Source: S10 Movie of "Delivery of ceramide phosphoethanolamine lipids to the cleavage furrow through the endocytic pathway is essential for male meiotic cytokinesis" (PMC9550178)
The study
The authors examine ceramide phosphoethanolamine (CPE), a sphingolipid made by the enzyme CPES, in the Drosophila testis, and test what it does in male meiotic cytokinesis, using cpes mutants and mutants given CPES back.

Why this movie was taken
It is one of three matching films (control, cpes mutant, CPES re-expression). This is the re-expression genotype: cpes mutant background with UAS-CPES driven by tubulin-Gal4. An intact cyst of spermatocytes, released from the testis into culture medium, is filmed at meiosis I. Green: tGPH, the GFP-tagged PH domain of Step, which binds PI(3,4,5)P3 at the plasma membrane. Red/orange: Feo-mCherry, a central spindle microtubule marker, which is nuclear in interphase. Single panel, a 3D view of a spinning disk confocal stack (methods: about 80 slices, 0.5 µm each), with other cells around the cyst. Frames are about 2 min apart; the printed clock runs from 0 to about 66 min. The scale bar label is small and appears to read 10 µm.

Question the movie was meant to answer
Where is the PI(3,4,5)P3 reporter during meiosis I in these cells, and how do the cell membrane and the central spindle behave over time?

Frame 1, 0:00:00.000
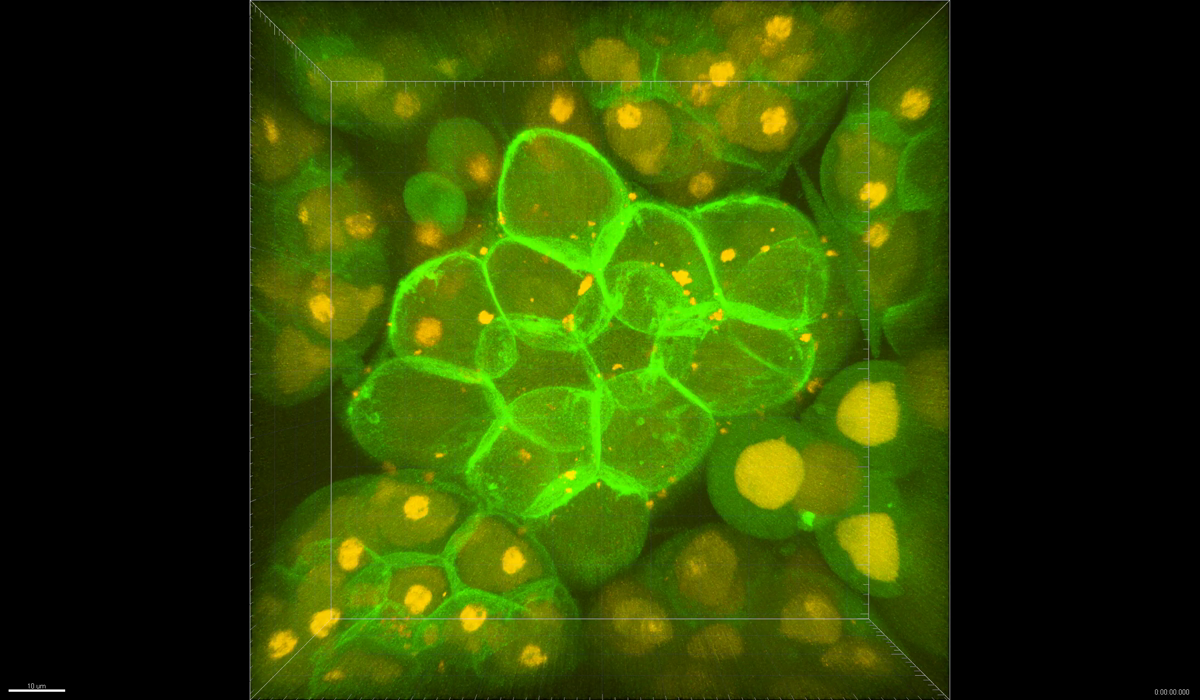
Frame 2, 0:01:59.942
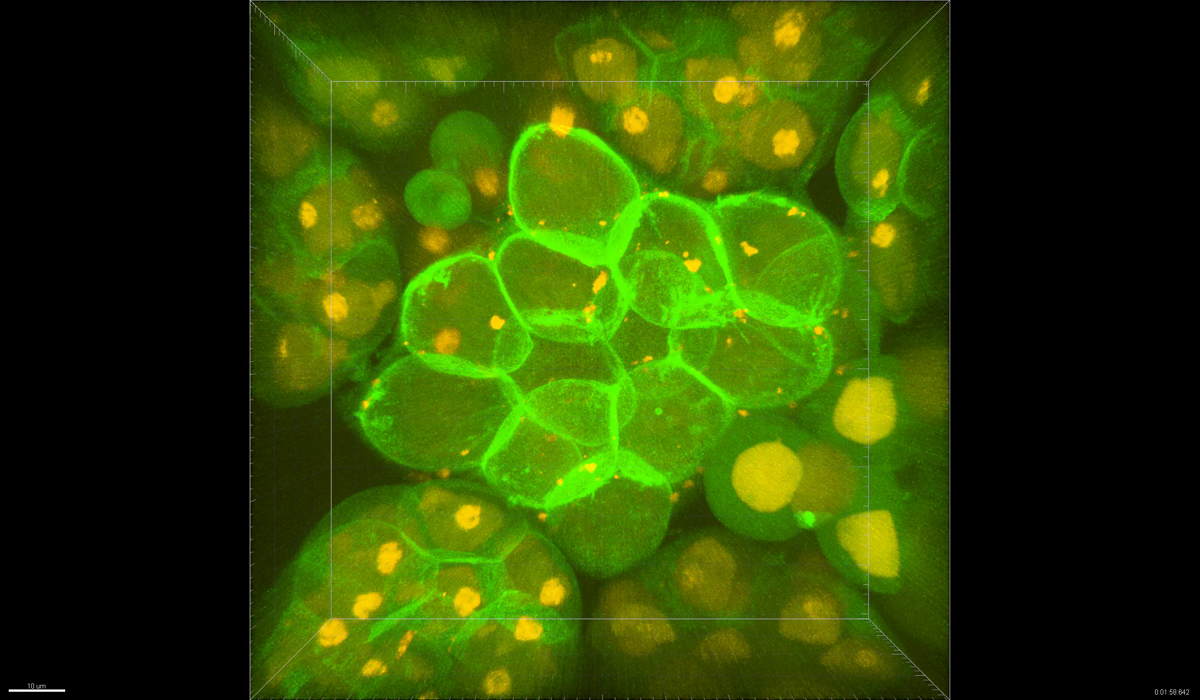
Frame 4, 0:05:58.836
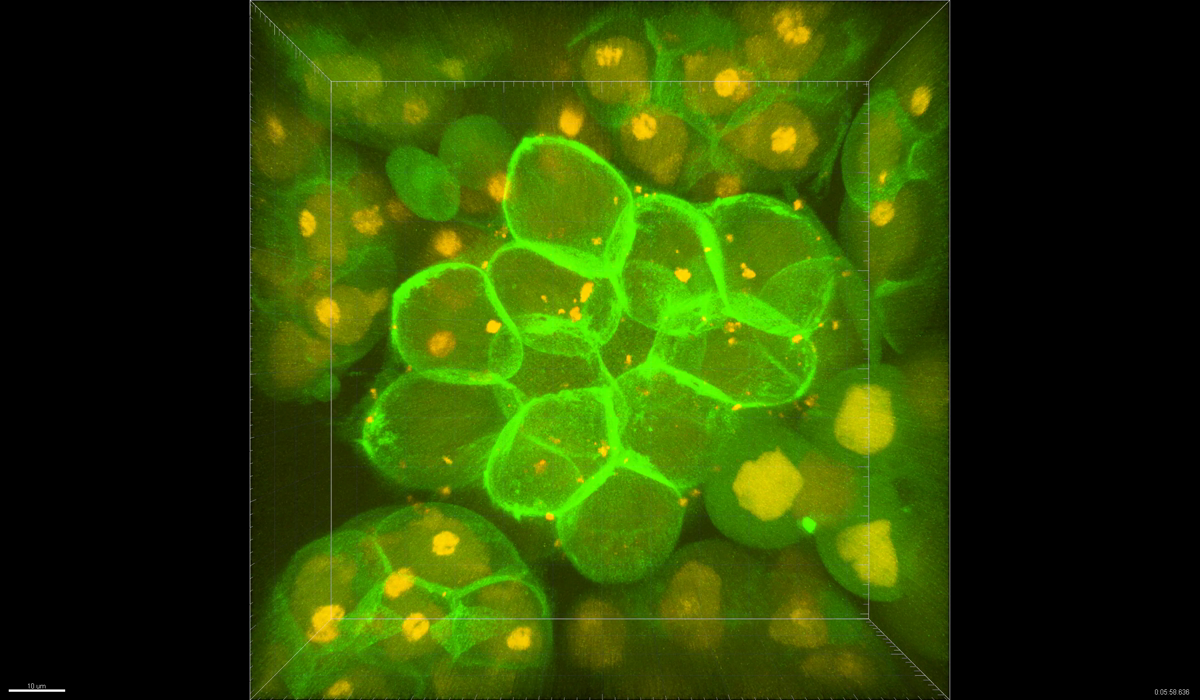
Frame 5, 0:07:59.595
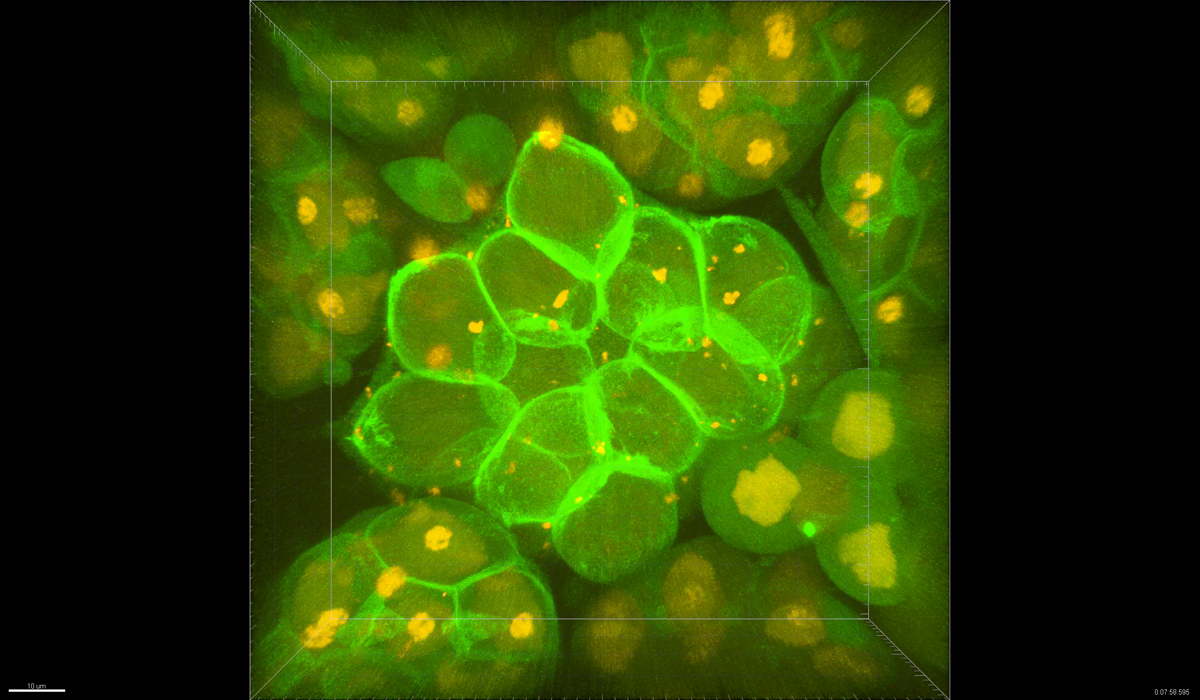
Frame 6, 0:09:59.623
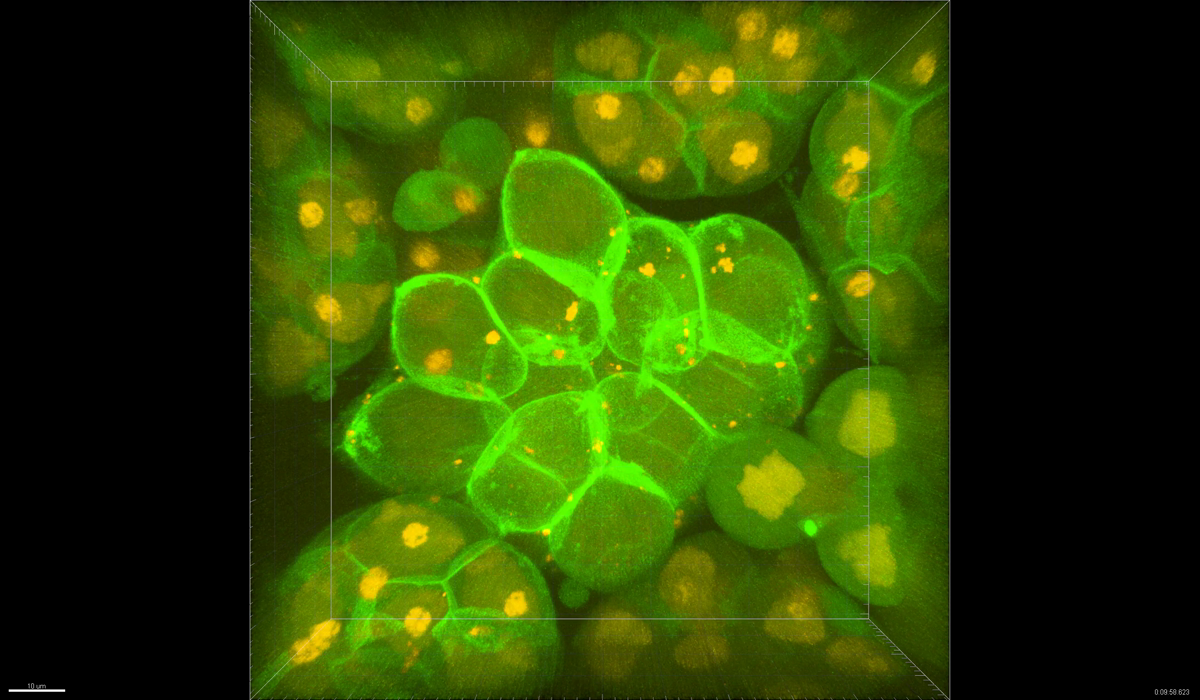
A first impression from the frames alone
Meiotic neighbours lack a PI(3,4,5)P3 rim but still load Feo onto bundles. In the frames, these cells keep tGPH diffuse with little membrane outline for the whole film. They still release nuclear Feo (about frames 4-10) and load it onto streaks from about frame 28. The cyst beside them has strong tGPH outlines at comparable stages. All cells should share one genotype, so the difference is unexpected. Inference: anaphase Feo loading may not need strong cortical PI(3,4,5)P3. Mosaic or low CPES expression, membrane damage, loss of cyst cell contact or low PI3-kinase signalling could each remove the rim. The film ends before these cells furrow.

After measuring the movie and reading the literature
Rounded cells beside the cyst lack PIP3 rim
In one film, three of three loose, rounded fly sperm-precursor cells showed no clear PI(3,4,5)P3 membrane rim yet still loaded a spindle protein in meiosis, which fits the paper's own statement that this rim depends on an intact cyst.

At the lower right of the CPES re-expression film sit three large round spermatocytes outside the faceted cyst. They start with nuclear Feo, release it over frames 1-10, stay quiet, and from frame 28 load Feo onto fibres that become rings or bands by frames 32-34. In 3 of 3 the PI(3,4,5)P3 reporter shows no clear rim. Cell A is the solid case (0.83-0.91 in seven clean frames); C is noisier and B is good only at frame 1 (0.57).

Several results limit this. Free-edge ratios do not separate the neighbours from everything else: mutant edges run 0.91-1.30, some edges of the filmed cyst are about 0.85-1.0, one late control edge is 0.94, and a packed interphase cyst's outer edge is 0.50. I therefore measured lines between cells. The neighbours' two interfaces score 0.04-0.17, the same as cell interior; filmed-cyst contacts score 1.14-1.49, mutant contacts 0.35-0.66 (5 of 5) and control contacts 0.36-1.30 (3 of 3). These are projections, so a neighbour interface could be a gap.

The cause is not tested, because the film has no bright field or cyst-cell marker. The source paper supplies the likely one: membrane and furrow tGPH strictly depends on the intact cyst, perhaps through mechanical force. Testes are torn open with needles, and cysts lacking their cyst cells occur. Rounded, loosely placed cells fit an opened cyst.

The main rival, patchy tub-Gal4 leaving these cells without CPES, has some support: S6 and S7 contain Feo-positive germ cells with little Gal4-driven reporter. But mutant cells in S9 keep contact lines, and the authors find no significant control-mutant difference over 8 and 12 cysts. Gross leakage is unlikely, since soluble reporter is held.

What remains as new is small: one film, three cells, loading Feo with no detectable rim, ending before furrowing. For PI(4,5)P2 the paper already says acute loss of the signal does not stop meiosis I cytokinesis; it does not say this for PI(3,4,5)P3 or Feo. None of the five other films opened has such cells. I judge this a bystander effect that the paper has largely explained.

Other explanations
1. Mosaic or silenced tub-Gal4>UAS-CPES, making these cells cpes-like. For: S6 and S7 hold Feo-positive germ cells in which the Tub-Gal4-driven PLCdelta-PH-GFP is weak or absent, so driver output may vary with cyst or stage; mutant free edges overlap the neighbours. Against: mutant cells keep contact lines (5 of 5 at 0.35-0.66) whereas neighbours do not, and the paper finds no significant control-mutant difference (Fig 4H). tGPH is not Gal4-driven. If the neighbours were also unwrapped, CPES level could not be judged at all. About 8%. 2. Cell damage or leakiness. Against: soluble tGPH is kept about 50 min (f1-26) and Feo cycles on time order; no viability dye. About 6%. 3. Depth, rendering or cytosol masking. For: some cyst free edges and a packed interphase edge score 1 or less; interfaces may be projected gaps. Against: outlines and nuclei are sharp, cell A is cleanly traced in many frames. About 8%. 4. Stage. Against: rimless from nuclear Feo to loading, while an interphase cyst nearby and the filmed cyst at loading show contact lines. About 3%.

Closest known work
Nearest: PMC9550178 (source, opened): same reporter and the same dependence on an intact cyst, stated without an image or count of opened cysts. Left as new: one example (3 cells) of Feo loading while the rim is not detectable. PMC8870657 (review, opened at matching passages): Feo marks the overlap region of spermatocyte anaphase spindles, and PI(4,5)P2/PI(4)P act at the furrow; the search for PI(3,4,5)P3, PIP3 and cyst cells gave no passage linking wrapping to the rim. PMC4006750 (GOLPH3) and PMC4631508 (exocyst): not opened, abstracts only; spermatocyte cytokinesis, not PI(3,4,5)P3 or wrapping.

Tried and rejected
First S9 rim traces used wrong cell centres and were discarded, then redone with the overlay checked. The claim that S9 free edges exceed the neighbours was wrong (they overlap) and is withdrawn; contact lines replaced it. Neighbour A f34 trace failed on Feo streaks; neighbour C f1 is distorted by its nucleus; B traces at f11-27 are too noisy. The A-C profile crosses a bright dot. The red rise at f16-22 in A is overlapping cyst Feo. Mosaic CPES was considered seriously but contact lines speak against it.

